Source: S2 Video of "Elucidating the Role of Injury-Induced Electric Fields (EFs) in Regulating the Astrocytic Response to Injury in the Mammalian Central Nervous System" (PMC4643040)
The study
The authors expose purified rat cortical astrocytes (from postnatal day 2 cortex) in culture to constant direct-current electric fields of 0, 4, 40 or 400 mV/mm and examine what the cells do at each strength.

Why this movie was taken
It is the 4 mV/mm recording in a set of four, one per field strength; 4 mV/mm was chosen to represent uninjured tissue. Cells were seeded on fibronectin-coated glass in a field chamber at least 16 h before filming and kept at 37°C in 5% CO2. Single panel, transmitted-light differential interference contrast (DIC), 20x objective, no fluorescent marker. One image every 3 min, 251 frames. The clock at top left (h:min) runs from -00:30 to 12:00; the field is switched on at 00:00. The cathode (-) is marked at top centre and the anode (+) at bottom centre, so the field axis is vertical. Scale bar at bottom right, 20 µm.

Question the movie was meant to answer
How do the astrocytes look and behave before and during exposure to a 4 mV/mm field, and does anything differ between the two periods?

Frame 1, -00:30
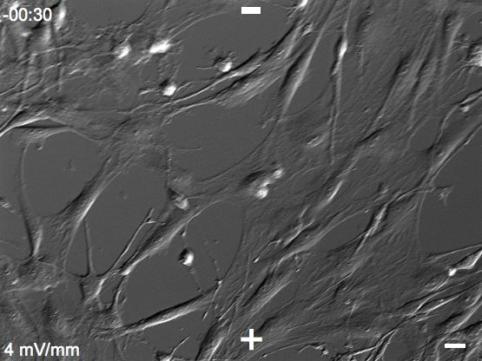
These are cortical astrocytes, which in culture flatten onto fibronectin through integrin adhesions. Actin and myosin pull against those adhesions, while protrusion and retraction at the margins let each cell crawl or reshape. In the brain they support neurons and, after injury, can become reactive, some of them elongating and helping to wall off the lesion. Injury currents create electric fields, and in other cell types such fields can bias protrusion, probably through membrane receptors and ion transport. This recording tests the uninjured level, 4 mV/mm, which drops only a fraction of a millivolt across a cell tens of micrometres long.

With the field still off, the astrocytes are already well spread and connected. They form a nearly continuous sheet on one side and, elsewhere, a network of long processes around bare substrate. The smooth, inward-curving borders of these gaps suggest tension held between anchored points, and fine parallel ridges within the sheet are probably actin bundles or aligned processes. Many cells already lie oblique to the future field axis, so this orientation cannot be a field response. The small, compact, highly refractile bodies, some with thin processes, may be poorly spread astrocytes, other glia or dying cells; DIC alone cannot tell. Movement cannot be judged from one frame.

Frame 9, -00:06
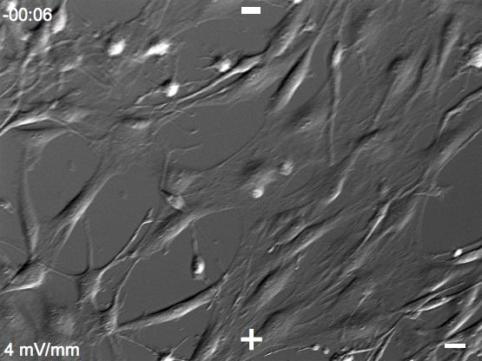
Before any current flows, the astrocyte culture is already remodelling, so motility here needs no applied field. The compact cell in the lower gap shifts toward the future anode within 24 min, stretching from a rounded body into a teardrop that trails a thin process. This is probably adhesion and traction at one end with slower release at the other, and its direction is chance or set by neighbours.

At the left, a cell with a broad, ruffled margin holds it until about -00:15, then draws in to a thicker, sharp-edged body by -00:09. That suggests adhesion release followed by actomyosin contraction. Around the central gap, thin margins shift modestly and fine processes reshape, while the sheet keeps its oblique alignment.

The paired refractile bodies on the sheet move apart and lose some contrast. They could be daughters respreading after division, but no division was seen, and loosely attached cells or debris would fit too.

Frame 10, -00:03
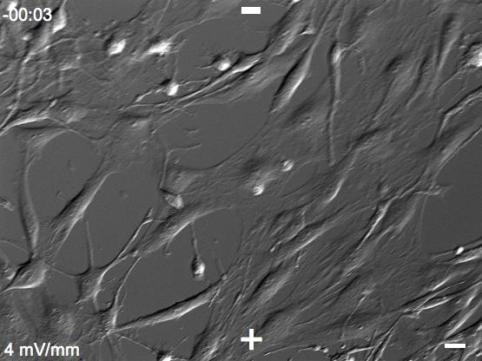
In these three minutes, still without current, the astrocytes essentially hold their shape. The margins bordering the gaps stay anchored and curved, and the oblique alignment of the sheet is unchanged, as expected if adhesion and actomyosin tension are near balance over so short a time. The compact cell in the lower gap keeps its teardrop form and trailing process with almost no further advance, so its earlier movement was probably intermittent.

Thin processes and surface ridges in the upper-left sheet look slightly rearranged. Small ruffles could do this, but the whole field is also crisper, so a focus change may account for much of it.

The paired refractile bodies barely separate further and are sharply outlined again. Their earlier loss of contrast was therefore probably focus, and it no longer supports respreading after division. This slow, patchy remodelling is the baseline for judging the field.

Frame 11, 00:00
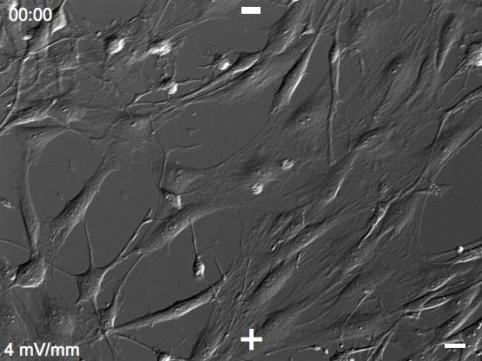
The astrocytes have barely moved in the three minutes up to the moment the field is switched on, so this frame is effectively the end of the field-free baseline. The borders of the bare gaps keep their curves, the long processes stay attached at the same points, and the sheet holds its oblique alignment. Adhesion and actomyosin tension therefore still look balanced. The compact teardrop cell in the lower gap also stays put, consistent with intermittent movement.

The cell interiors now show more detail, with granules, probably organelles or vesicles, and small dense spots in some cell bodies that may be nucleoli. The refractile bodies look rougher too. Because this sharpening appears across the whole culture at once, it is a focus shift and is not evidence of blebbing or a field response.

Any effect of the field on protrusion or alignment would have to develop from here, against this slow, patchy remodelling and pre-existing orientation.

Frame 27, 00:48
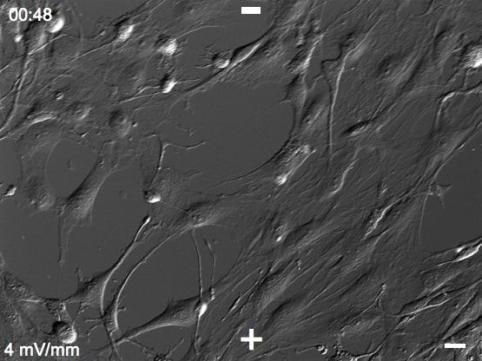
Two astrocytes divide within 45 min of the field coming on, so proliferation joins crawling in remodelling the network. The lower-left cell that had already drawn in before current flowed is round by 00:06, becomes two rough, adjoining bodies at 00:21, and both are flattening by about 00:27. Beside the central gap, a spindle cell contracts into a refractile body by 00:33, pinches into two lobes by 00:39, and both are nearly flat by 00:48. A stiffened actomyosin cortex is known to drive mitotic rounding [PMC3763371]; cytokinesis and quick re-adhesion would then explain the rest. A third cell, beside the lower-left daughters, is compacting at 00:48.

By 00:09 the long left-hand process has let go of its lower neighbour, and its cell spreads a thin lamella around the adjacent oval gap. The sheet's thin margin at the central gap withdraws, mostly between 00:24 and 00:33, probably as adhesions yield to tension. The paired bodies shift with it and now look joined.

The teardrop cell advances onto the lower process, but it was already heading toward the anode before current flowed. Directions are otherwise mixed and the oblique alignment persists, so no field bias is evident.

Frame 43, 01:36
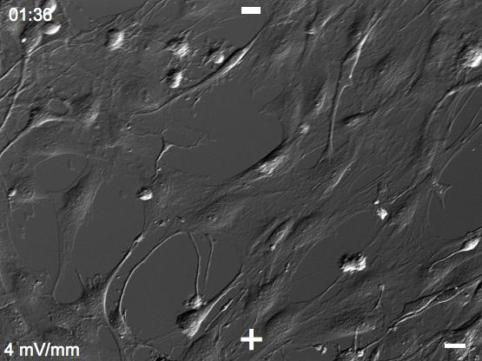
An astrocyte within the oblique sheet abruptly loses its spread form, probably to divide. Between 01:12 and 01:21 it gathers into a compact body on thin tethers, leaving bare substrate; it is nearly spherical by 01:30 and rough and lobed by 01:36. The lobes are probably blebs, and the lower-left cell looked similarly rough as it split at 00:21. Blebs at the poles are known to accompany anaphase [PMC8065111], so late mitosis is likelier than early apoptosis, but separating daughters would decide.

At the lower left, the cell that was compacting at 00:48 divides: it is round by 00:51, two bodies at 00:57 and almost flat by about 01:03. In the lower gap, a broad cell lets go at one end and compacts beside the former teardrop cell, mostly after 01:27.

Elsewhere astrocytes spread: the left-hand cell widens a thin process into a broad foot reaching the cells below, and lamellae enter the oval gap and the central gap's right side. Only some of this growth points toward the anode, and the sheet's orientation persists, so cell-cycle rounding and adhesion turnover explain it without any field bias.

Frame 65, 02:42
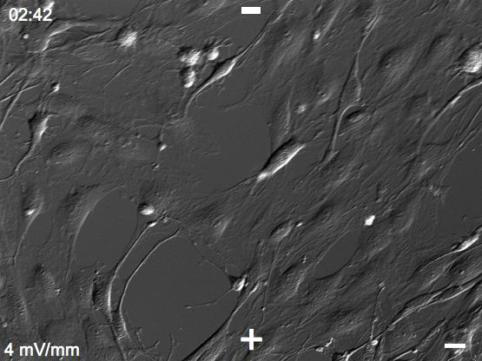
Three astrocytes complete division here, so proliferation is now a main source of remodelling alongside crawling. The lobed cell left unresolved at 01:36 parts into two bodies by 01:39, which stretch along the sheet's oblique axis by 01:42 and flatten by 01:57. That makes apoptosis very unlikely and the lobes blebs of late mitosis; the daughters' spreading helps narrow the adjoining gap.

The compacted cell in the lower gap rounds by 02:00, is rough and cleft at 02:03 and forms two bodies at 02:06, which flatten along the margin by about 02:12. In the upper-left sheet, a flattened cell retracts from about 01:57, is a smooth, compact body by 02:09, becomes two adjacent bodies at 02:18 and is nearly flat again by 02:42. All three fit mitotic rounding, cytokinesis and rapid re-adhesion, although DIC does not show chromosomes.

The three pairs separate along clearly different axes, so division shows no common orientation to the field. The former teardrop cell's long processes thin and mostly disappear, lamellae cover much of the left-hand gap, and an elongated cell beside the central gap thickens, probably by contraction or early rounding. No field bias is apparent.

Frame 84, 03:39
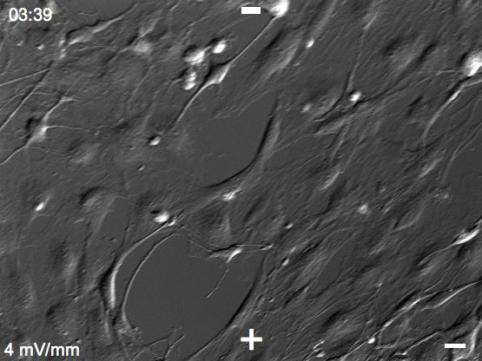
Another astrocyte divides, adding to the turnover of this sheet. The thickened cell beside the central gap narrows to a fine waist by 02:48, and its two halves draw apart along the oblique axis by 03:00, then flatten. This fits cytokinesis and rapid daughter respreading, so its earlier thickening was more likely mitotic than simple contraction. The half nearer the gap merges into a smooth, curved margin, probably under tension. At the cathodal edge of the field, another cell rounds up by 03:21 on a long process and stays round; mitosis is possible but unresolved. At the anodal right edge, a third cell rounds by 03:18, roughens by 03:27 and is flat by 03:33, a quick cycle that fits division, but it lies partly out of view and daughters cannot be confirmed.

The small compact cell at the lower gap's edge shifts toward the cathode, mostly by 03:12, after extending new processes, whereas this group of cells earlier moved toward the anode. Meanwhile, spreading lamellae shrink the oval left-hand gap and close the small gap in the right-hand sheet. Reversed travel, closure from several sides and unchanged oblique alignment still argue against a field bias.

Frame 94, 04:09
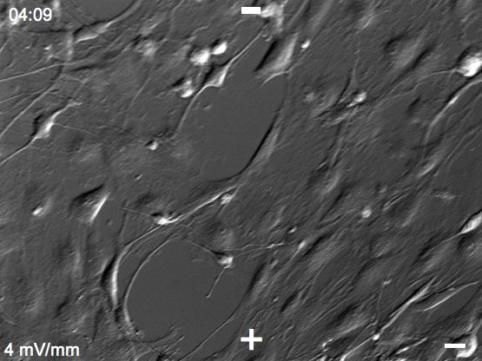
Local contraction now outpaces spreading at several margins. On the cathodal side of the central gap, an astrocyte draws its thin front back into a thick, sharp-edged body, mostly after 03:54, and the gap extends toward the cathode. Near the oval left-hand gap, another flattened cell thickens to a sharp edge from about 03:54. Adhesion release under actomyosin tension would explain both; early mitotic rounding is possible, but neither cell has become round. Between two compact cells below the central gap, a process tightens into a cord, probably also under tension.

The cell that rounded at the cathodal edge abruptly becomes rough and lobed between 03:39 and 03:45 and stays irregular. The same roughening came with division in several cells of this culture, so late mitosis is likely, but it is partly out of view and no daughters can be counted. One refractile body of the cluster extends a thin process, suggesting a living cell rather than debris.

The small compact cell at the lower gap drifts slightly back toward the anode. With another reversal and the oblique alignment intact, there is still no evident field bias.

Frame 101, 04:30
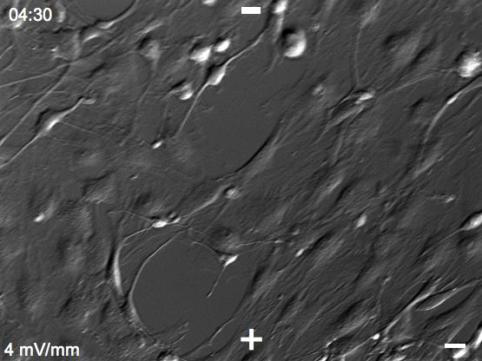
One contracting astrocyte divides and another commits to rounding, so both thickenings noted at 04:09 look like mitotic entry. Near the oval left-hand gap, the sharp-edged cell pinches into an hourglass of two bodies at 04:18, and these spread apart and are almost flat by 04:30. It divides without ever becoming a clean sphere, so it probably kept some adhesion throughout. On the cathodal side of the central gap, the other cell pulls in its remaining angular front by 04:15, is nearly spherical by 04:24 and stays smooth and undivided at 04:30. A tense actomyosin cortex and loss of adhesion would do this, and mitotic entry is the likeliest reason, though only daughters would prove it.

Along the central gap's right side, the margin loses its sharp relief and faint ridges appear farther into the gap, probably a thin lamella spreading as tension eases. The left-hand spindle cell lengthens along the existing oblique axis. The compact cell at the lower gap barely moves, and no field bias is evident.

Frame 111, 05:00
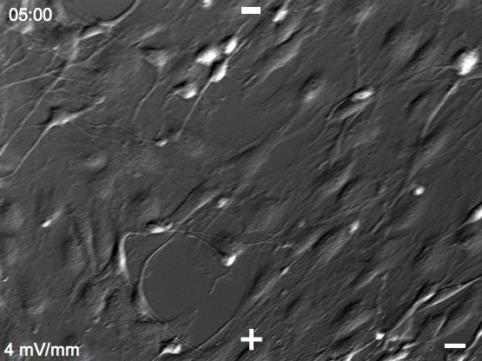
The rounded astrocyte beside the central gap divides, confirming that its earlier withdrawal was mitotic rounding. Two adjoining bodies replace the sphere by 04:36, and the one nearer the gap becomes angular by 04:39. Both are flattened by 05:00, so the daughters regain adhesion within about 25 min, probably by rebuilding integrin contacts and actin-driven lamellae. The gap-side daughter stretches along the sheet's existing oblique axis, suggesting guidance by neighbours or retained attachments.

This respreading reclaims the space opened by rounding. On the gap's opposite side, the curved margin also flattens and loses its sharp relief, mostly after 04:45, supporting the lamella inferred earlier. The bare area therefore shrinks from both sides.

At the lower gap, the left rim advances inward, while the thick neighbouring border draws from a smooth arc into a sharp corner, probably as tension concentrates at one anchor. The compact cell stays put, though its thin process kinks. Closure from opposing sides still shows no field bias.

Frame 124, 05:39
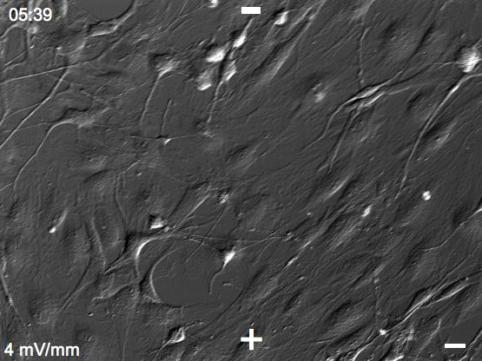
Spreading again dominates, and astrocyte lamellae cover much of the remaining bare substrate. The last smooth patch of the central gap loses its outline, mostly by 05:27, probably as thin actin-driven fronts meet. At the lower gap, the left rim moves inward and the lower end fills. The sharp corner noted at 05:00 softens into an arc by about 05:27, so its tension was probably redistributed as an anchor slipped or released.

In the refractile cluster, the outlying body moves toward its neighbours by about 05:18, leaving a fine strand that looks disconnected from it. This is probably a retraction fibre or detached process. To the cluster's right, a compact spindle cell flattens and lengthens along the oblique axis, while the left-hand spindle cell broadens its tip into a ruffled fan.

The sharper ridges from 05:33 are a focus shift, not new actin bundles. The sheet's alignment persists, and movements in several directions give no sign of field bias.

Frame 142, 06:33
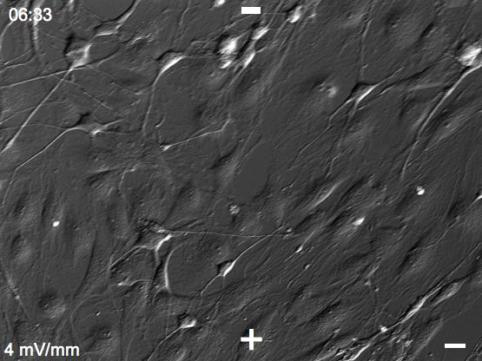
Another astrocyte divides, temporarily undoing part of the sheet's recent closure. Just cathodal to the lower gap, a flat cell begins gathering itself in by 06:06 as smooth bare substrate opens beside it. It is compact and round by 06:15, two angular bodies by 06:24 and nearly flat by 06:33. This sequence fits mitotic rounding, cytokinesis and fast integrin-mediated respreading. The gap it left has only begun to close, so daughter adhesion precedes full recovery of the area.

The lower gap continues to narrow as its left rim moves in, while the compact cell there grows a second, oppositely directed process and becomes a spindle. The thin strand bridging to that rim's cell straightens, probably under tension. Toward the cathode, the refractile cluster loses its long process by about 06:06 and packs together, while the neighbouring arc-shaped cell and the left-hand process-bearing cell thicken, suggesting contraction.

The oblique alignment persists, with no consistent field-directed movement.

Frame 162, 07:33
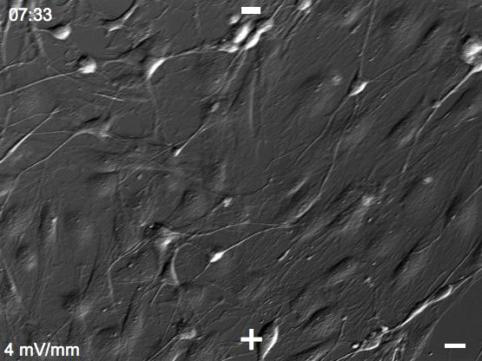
A process-bearing cell at the upper left divides, so its thickening at 06:33 was more likely preparation for mitosis than simple contraction. It is two adjoining bodies at 06:45, and these draw clearly apart by 07:33. Both remain compact and refractile nearly 50 min later, whereas the flat astrocytes' daughters respread within about 25 min. They may adhere more weakly or be another glial type; DIC cannot tell. The long oblique process beside this cell loses its connection by 06:42, leaving a free-ended strand.

Astrocyte lamellae meanwhile cover the bare patch left by the 06:06 rounding, mostly by 07:12, and fill most of the lower gap. Contraction continues elsewhere: the arc-shaped cell pulls a straight cord to the refractile cluster, and a small smooth gap opens beside its descending process by 07:24. The upper-right process-bearing cell also compacts. At the anodal edge of the field, a flat cell thickens to a sharp crescent from about 07:24, as cells here have done before dividing.

The daughters separate mostly along the field axis, but one division shows no bias, and the oblique alignment persists.

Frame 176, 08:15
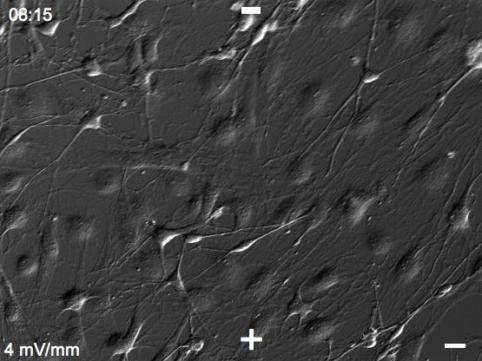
The process-bearing cells remodel most here, trading tension between their processes while some bodies travel along them, and one flat astrocyte divides. At the anodal edge of the field, the crescent-edged cell compacts by 07:36, pinches at 07:39 and is two bodies by 07:42, which are nearly flat by about 08:00. The arc-shaped cell loses its thick concave edge between 07:39 and 07:48 and throws a ruffled fan toward the cathode. Its cord to the refractile cluster becomes wavy by 08:00, consistent with relaxed contraction or a shifted anchor, and the nearest cluster body stretches along it. The upper-left daughters move farther apart and turn angular, so they are finally starting to re-adhere.

The branched cell near the lower gap gives way to two bodies on one process by 08:09. Without visible rounding, soma translocation or an overlapping cell is as plausible as division. Lower in the sheet, stellate bodies sharpen by 08:09–08:15, probably through local retraction.

A small bulb-shaped body creeps toward the anode, trailing its process, while the nearby spindle cell slides along the oblique axis slightly toward the cathode. Existing processes, more than the field, seem to guide movement.

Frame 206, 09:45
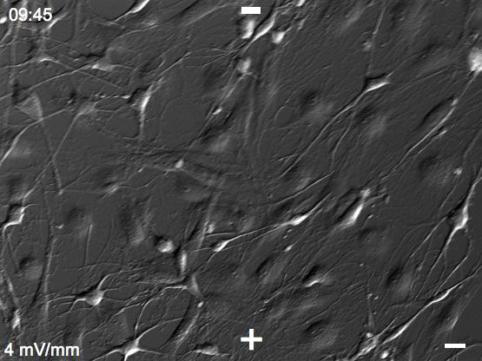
Process-bearing cells now migrate along existing tracks and divide again. Near the former lower gap, the branched cell draws in its arms from about 08:45, is compact by 09:09, forms two adjoining bodies at 09:15 and has parted by 09:21. This fits cytokinesis, although its rounded stage keeps a tapered end. One daughter is still compact at 09:45 while the other has lengthened. The spindle cell beside it slides its soma some 60 µm obliquely along its process toward the cathode, then stalls after about 09:15. A second cell follows on the same process, over less distance and drifting slightly anodally. Actomyosin pulling on a gripped leading process could drive both.

Other cells contract or relax: the arc-shaped cell loses its cord to the refractile cluster and its body shifts anodally, while two neighbouring flat cells low in the sheet draw up curved edges, then largely flatten by 09:45. At the upper left, a flat cell gathers into a wedge from about 09:36. At the anodal right, another cell advances into the bare corner but covers only part of it. With travel in opposing directions along the oblique axis, guidance by processes still explains more than the field does.

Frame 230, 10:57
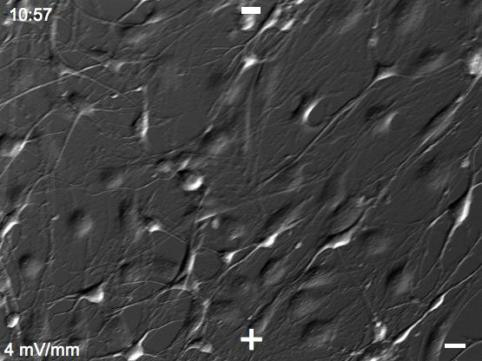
Flat astrocytes keep dividing, while process-bearing cells slide along existing tracks. At the upper left, the wedge-shaped cell becomes two bodies at 09:51, almost flat by about 10:03. Near the former lower gap, another flat cell draws up a crescent edge from 09:54, is compact by 10:09 and is two round bodies at 10:12, flattened by about 10:21. Mitotic rounding, cytokinesis and rapid re-adhesion explain both; one pair separates obliquely and the other nearly across the field axis.

A flat cell lying across the former central gap narrows into a thick ridge by 10:33, frees one end by 10:45 and is a compact, smooth body by 10:57. Adhesion release under cortical actomyosin tension would do this; mitotic entry is likely but needs daughters to prove it. A cell in the right-hand sheet also has a sharp crescent edge at 10:57, whose outcome is open.

The spindle cell that stalled after moving cathodally now reverses, travelling about 30 µm anodally along the same process. A thicker neighbour also shifts anodally, then stretches obliquely. One of the daughters noted at 09:45 creeps cathodally and extends a thin process, while the other lengthens. This mixed travel still shows no field bias.

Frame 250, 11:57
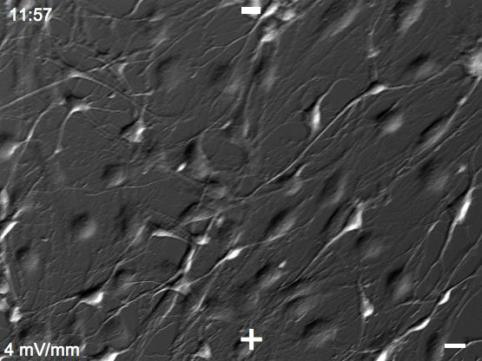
The astrocyte culture ends nearly 12 h of field still exchanging adhesion and contraction locally, and still dividing. The compact sphere at the former central gap stays round until 11:03 and is two adjoining bodies at 11:06. One flattens into a ridge by about 11:12, while the other stays round until about 11:21 and is nearly flat by 11:27, so this was cytokinesis with uneven respreading of the daughters. Just cathodal to it, another flat cell thickens by 11:18, and a smooth oval gap opens beside it between 11:36 and 11:48. Its contraction probably pulled the thin margin free.

The crescent-edged cell in the right-hand sheet does not round or divide; it narrows into a spindle with a long curved process, so a sharp crescent here can also mean simple contraction.

The sliding spindle cell continues about 35 µm obliquely toward the anode, while the smaller body ahead of it and its thicker neighbour shift cathodally. Such opposed travel, with the oblique alignment intact, shows no evident bias at 4 mV/mm. The 30 min baseline leaves a weak effect possible.

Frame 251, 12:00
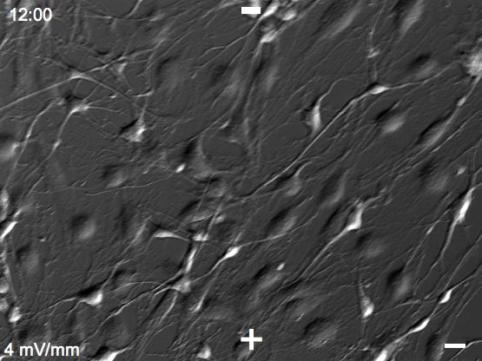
The astrocytes nearly hold still over these last three minutes, as expected when adhesion and actomyosin tension are close to balanced. The oval gap that opened by 11:48 stays bare. Its cathodal rim gathers into a slightly thicker edge while faint texture appears along its right side, perhaps the start of a lamella, so neither closure nor further tearing is established. The small body at the nearby process junction changes from angular to two-lobed, probably a local shape change, since three minutes cannot show division. The sliding spindle cell scarcely advances, again fitting intermittent movement along its process. Slightly crisper fine processes elsewhere are probably a focus change.

Across the recording, the astrocytes crawl, divide, contract and respread, and most of the original bare substrate is covered. Remodelling was already under way before current flowed, and the sheet's oblique alignment predates the field. I see no clear turn toward, away from or across the 4 mV/mm axis, although the short baseline and absence of tracking cannot exclude a weak effect.

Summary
Cultured cortical astrocytes hold a shape set by integrin grip on fibronectin, actin-driven lamellae and actomyosin tension, and neighbours constrain where each can go. At -00:30 they already formed an oblique sheet with tensed borders around bare gaps, and a compact cell moved before current flowed. Bare substrate grew slightly at first, from about 8 to 11% of the field by 01:00, as cells let go or rounded. It then fell below 1% by 05:33 as lamellae advanced from several sides; most of the lower gap had filled by 07:33.

Division ran alongside throughout. At least 16 cells become two bodies, from 00:21 to 11:06, often opening space that was later reclaimed. Flat cells rounded or thickened, split and usually flattened again within about 25 min. Process-bearing cells divided at 06:45 and 09:15, and their daughters respread more slowly. After about 07:30 these cells shifted tension between processes and slid along them; one went cathodally to about 09:15 and then back anodally. By 12:00 the culture was nearly continuous, with a new small gap and the oblique alignment intact.

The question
Answered for obvious effects, not for weak ones. Before the field (-00:30 to 00:00), the astrocytes were spread, obliquely aligned and modestly remodelling. During 4 mV/mm they crawled, divided, contracted and respread, with no evident turn toward, away from or across the field axis. Their dominant orientation stays within about 5° of its value at 00:00, and daughter pairs separate in widely scattered directions. In the companion recordings it also shows no lasting change at 0 mV/mm, but turns about 20° toward perpendicular to the field by 12:00 at 400 mV/mm, so the measure can detect a response.

The later culture does differ, being more continuous with more visible refractile, process-bearing cells. Time, proliferation and spreading could explain that without current: divisions of the same form occur at 0 mV/mm. No division is completed in the 30 min baseline, but at the later rate of a little over one per hour that is unsurprising. The short baseline, one field of view and a 0 mV/mm culture that starts nearly confluent leave a weak effect possible.

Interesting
1. Refractile, process-bearing cells become conspicuous late (08:15, 12:00), and one pair of daughters stayed compact for nearly 50 min after 06:45, whereas flat cells' daughters respread within about 25 min. They may be glial progenitors or a second astrocyte state. I am moderately sure of two behaviours but unsure of identity. Staining after filming for GFAP, A2B5, NG2 and Olig2, matched to tracked cells, would test this.

2. Somata slide along long processes, pause and reverse: one spindle cell travelled about 60 µm out and returned close to its start (08:15–11:57). Processes may act as guidance tracks. I am fairly sure of the movement, but not of the mechanism. Nuclear and membrane labels, myosin II inhibition and laser cutting of the leading process would test it.

3. Several daughters stretched along the sheet's existing axis (01:39–01:57, 02:48–03:00, 04:36–05:00) although division axes overall were scattered, so neighbours or retained fibres may restore alignment during respreading. Confidence is low, from few cases. Labelled chromosomes and actin, with division and respreading angles compared on aligned and sparse cultures without a field, would test it.

